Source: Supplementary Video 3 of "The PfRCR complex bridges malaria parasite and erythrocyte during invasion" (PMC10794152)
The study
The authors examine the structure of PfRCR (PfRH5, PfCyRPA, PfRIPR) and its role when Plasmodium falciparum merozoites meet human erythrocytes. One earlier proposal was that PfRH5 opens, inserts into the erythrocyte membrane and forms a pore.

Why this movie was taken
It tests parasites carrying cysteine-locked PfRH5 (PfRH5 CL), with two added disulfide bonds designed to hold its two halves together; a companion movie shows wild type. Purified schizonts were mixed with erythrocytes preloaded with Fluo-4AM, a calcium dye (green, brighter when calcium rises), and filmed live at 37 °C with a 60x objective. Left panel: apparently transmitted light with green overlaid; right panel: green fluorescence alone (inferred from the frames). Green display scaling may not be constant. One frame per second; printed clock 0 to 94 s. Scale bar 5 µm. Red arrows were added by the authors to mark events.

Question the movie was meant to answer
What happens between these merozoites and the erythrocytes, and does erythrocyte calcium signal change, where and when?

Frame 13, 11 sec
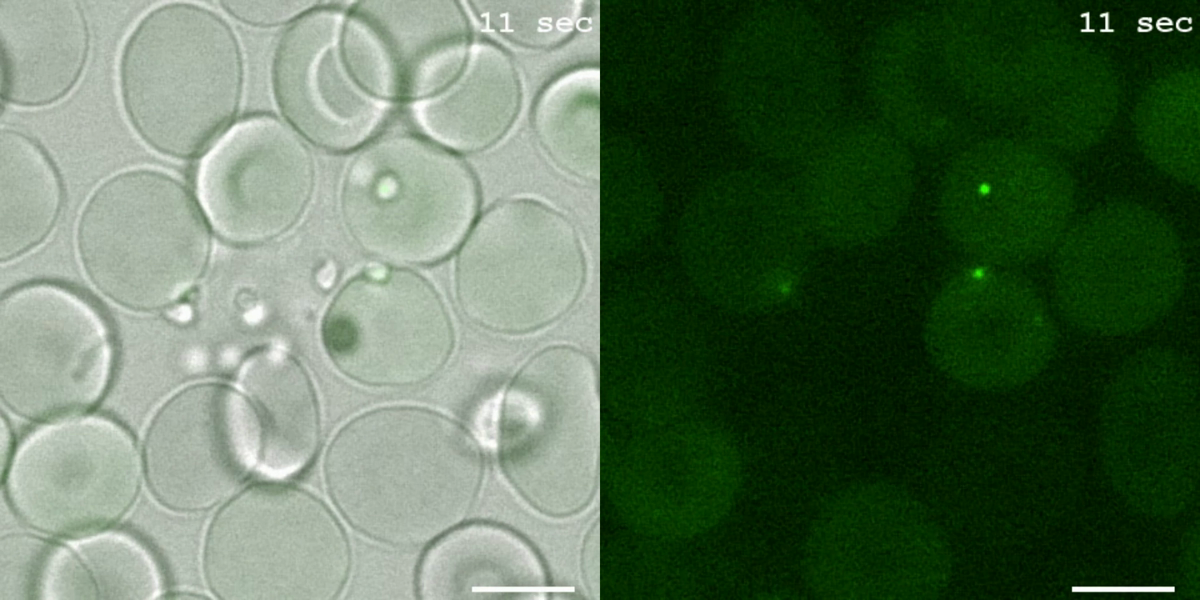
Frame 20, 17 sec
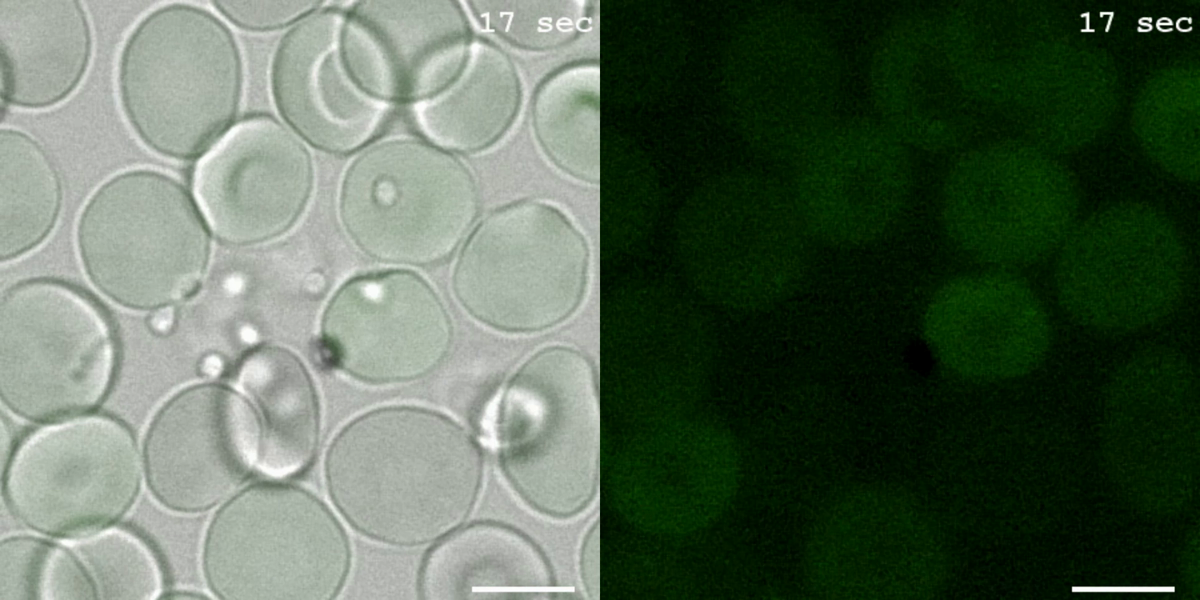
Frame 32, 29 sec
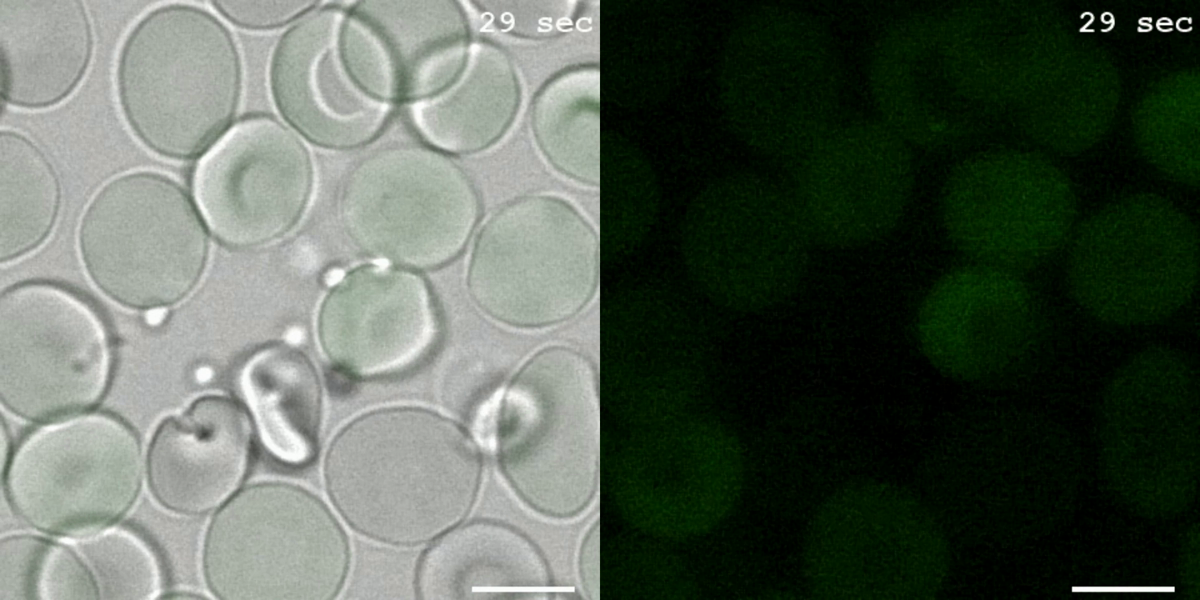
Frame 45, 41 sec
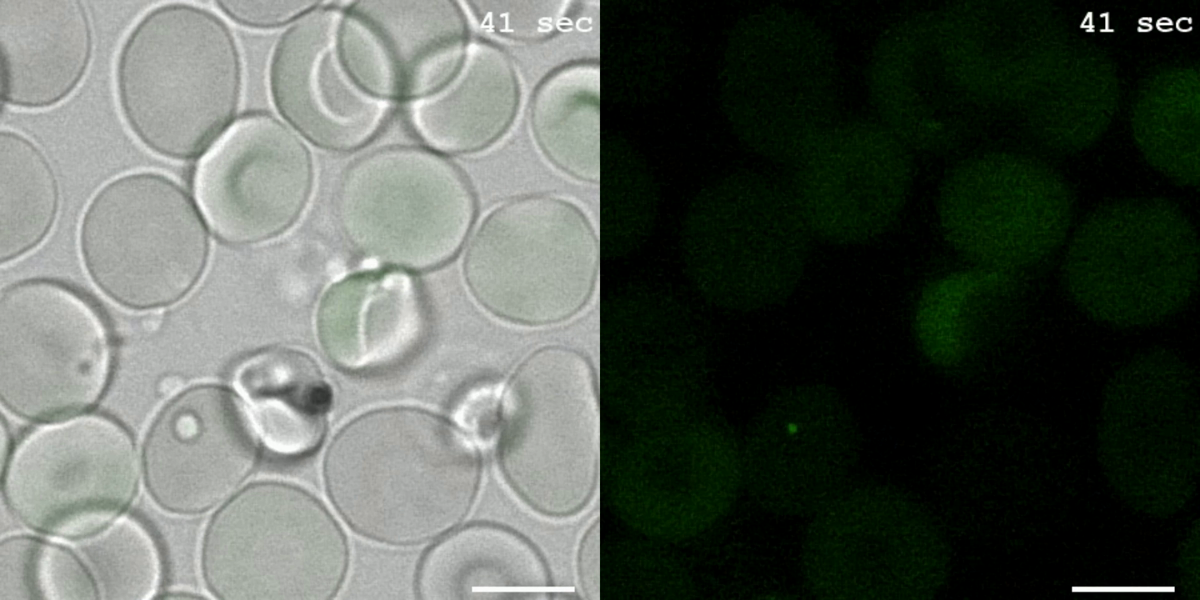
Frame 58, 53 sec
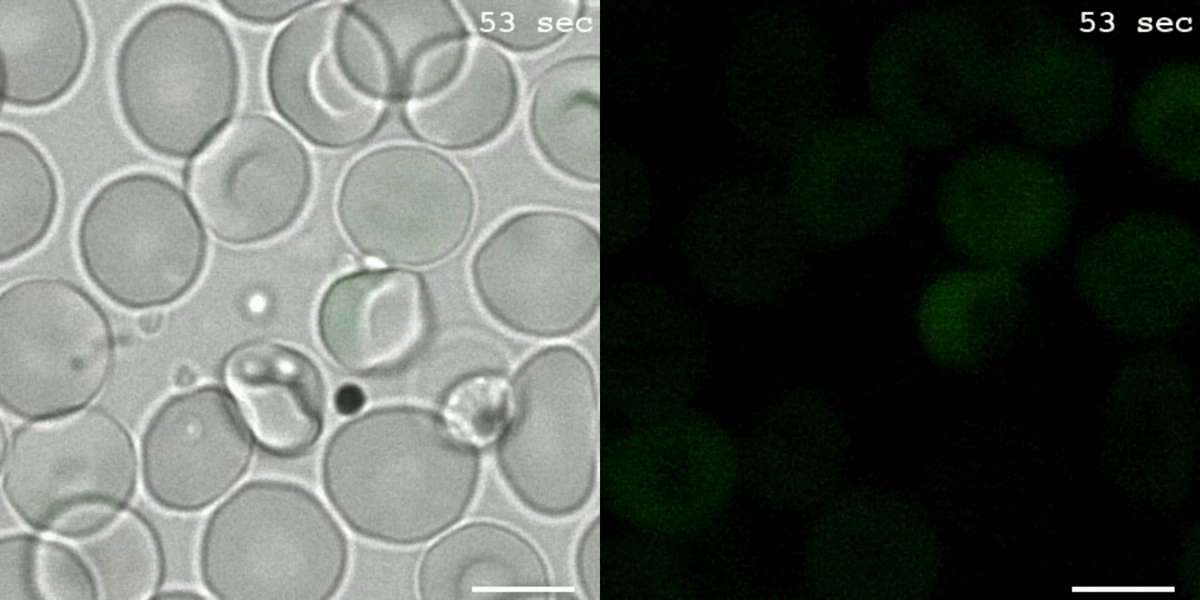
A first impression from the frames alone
The same body sequence follows the Fluo-4 focus in two hosts: a round ring-like body shrinks to a dot and disappears about 20-25 s after focus onset. Seen: in the first-engaged cell, focus onset is at 7 s. A ring-edged body about 1 µm across coincides with the focus at 10-11 s, becomes smaller and fainter at 17-23 s, is a dark dot at 26 s and is gone by 29 s. In the fourth cell, focus onset is at 36 s. A similar body is clear at 40-45 s, faint at 50-53 s, a small spot at 56 s and no longer clear by about 58-61 s. Inference: each note called the loss ambiguous, but two similar sequences at similar latency, while focus wandered differently, make pure defocus less attractive. Seen face-on, the ring could be the entry pit narrowing and sealing, with the dot as the last neck. It could instead be a merozoite losing optical contrast inside the vacuole, or drifting away. If it is pit closure, label-free imaging could time sealing against the end of the calcium focus, which comes before the body is lost in both cells.

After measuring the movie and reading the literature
A malaria parasite's entry, probably seen end-on
In two of four red cells marked by the authors, a small bright disc at the calcium flash keeps its size for about 8-13 seconds, shrinks to a dot and vanishes, probably because a parasite is going in end-on, but the film cannot show whether or when the cell surface seals.

A malaria merozoite pulls itself into a pocket of the red-cell surface, which then closes behind it. The first reader saw a round body at the calcium focus shrink and vanish in two cells, and asked whether this was the pit closing face-on. That cannot be settled here: there is one focal plane and no membrane or junction marker.

The sequence itself is real, in two of the four arrowed cells. In the first, focus onset is at 7 s; a dark-rimmed bright disc is clear from about 10 s, steady to about 17 s, narrow by 23 s and lost near 28 s. In the fourth, onset is at 36 s; the disc is steady to about 51 s, narrow by 57 s and lost near 59 s. The other two cells could not be measured. Focus wandered, but near-matched frames still differ about two-fold in width, and time accounts for size better than the focus proxy does.

At both sites a bright merozoite leaves as the disc becomes clear, which could mean a failed entry and an abandoned pocket. Earlier frames show a second ring-like object at each site, so the leaver is probably an extra merozoite, though identity is not followed unbroken. One wild-type event gives a side view: a bright body with a dark crescent shrinks onto the membrane and is gone about 16 s after focus onset, and a pale ring stays beneath it to the end. Lost contrast there was not a lost parasite. My preferred account, about 60% likely, is a parasite and pit seen end-on, fading as they enter haemoglobin of similar refractive index.

Several results count against it or limit it. The persisting ring is clear at one of three sites; it is equivocal in the fourth cell and absent in the first. In the wild-type event shrinkage starts before the focus ends, unlike the other two, and its measured areas rebound briefly. Vertical movement is not excluded.

The paper marks these as invasions and plots only flux frequency; its authors told reviewers that invasion takes about 25 s. Weiss and colleagues already place an 11 s calcium punctum just before a 10-11 s entry, including entries into the image plane, and light-sheet work follows sealing directly. What remains is a width curve from two cells: a familiar event at an informative angle, not a demonstrated clock for sealing.

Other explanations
1. Global focus drift alone: about 5%. Focus wandered, but near-matched pairs differ two-fold. Cell 4's own edge proxy was computed but not used in the regression.
2. The body keeps its size but moves in height or turns inside the cell: about 15%. For: bright-to-dark reversal in cell 1 frames 26-30. Against: similar time course in 2 cells. No z-stack; not excluded.
3. An empty pocket left by a merozoite that detached, then resorbed: about 15%. For: a bright merozoite leaves each site as the disc becomes clear (frames 11-17; 41-44), and little remains afterwards. Against: a ring-like object is already at each site beside the bright one (cell 1 frames 3-4; cell 4 frames 22-35, before the bright one arrives at 35). Identity was not followed unbroken through the deformation, so not excluded.
4. Something else or a mixture: about 5%. Pure pit closure without a merozoite contribution cannot be separated from the best explanation.

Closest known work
Nearest: PMC4344246 (opened by keyword; Weiss et al. 2015): Fluo-4 punctum starts on average 3.5 s before entry and lasts 11.3 s; internalisation takes 10-11 s; Fig. 5 legend marks invasions going into the image plane. Same: order, approximate timing, end-on geometry. Left as new: only the frame-by-frame width of the transmitted-light disc in two cells; I did not find such a curve in the passages read.
PMC8206130 (opened by keyword): light-sheet imaging of calcium flux, entry and vacuole sealing with dyes; it measures directly what this film can only suggest.
PMC7723409 (opened by keyword): sealing and its failure without SUB2; no comparable disc in passages read.
PMC7644091 (opened by keyword): stages of incomplete entry by video; no face-on ring measurement in passages returned.

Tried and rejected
Global defocus as sole cause. The departing bright blob as the disc itself: both are visible apart. My first reading, an abandoned vacuole, was downgraded after two merozoite-like objects were found at each site, not excluded. Residual-ring search: seen in wild type, equivocal in cell 4, absent in cell 1. Edge polarity of the large lower cell was insensitive to focus and dropped. The idea that shrinkage always follows focus loss failed in the wild-type event.

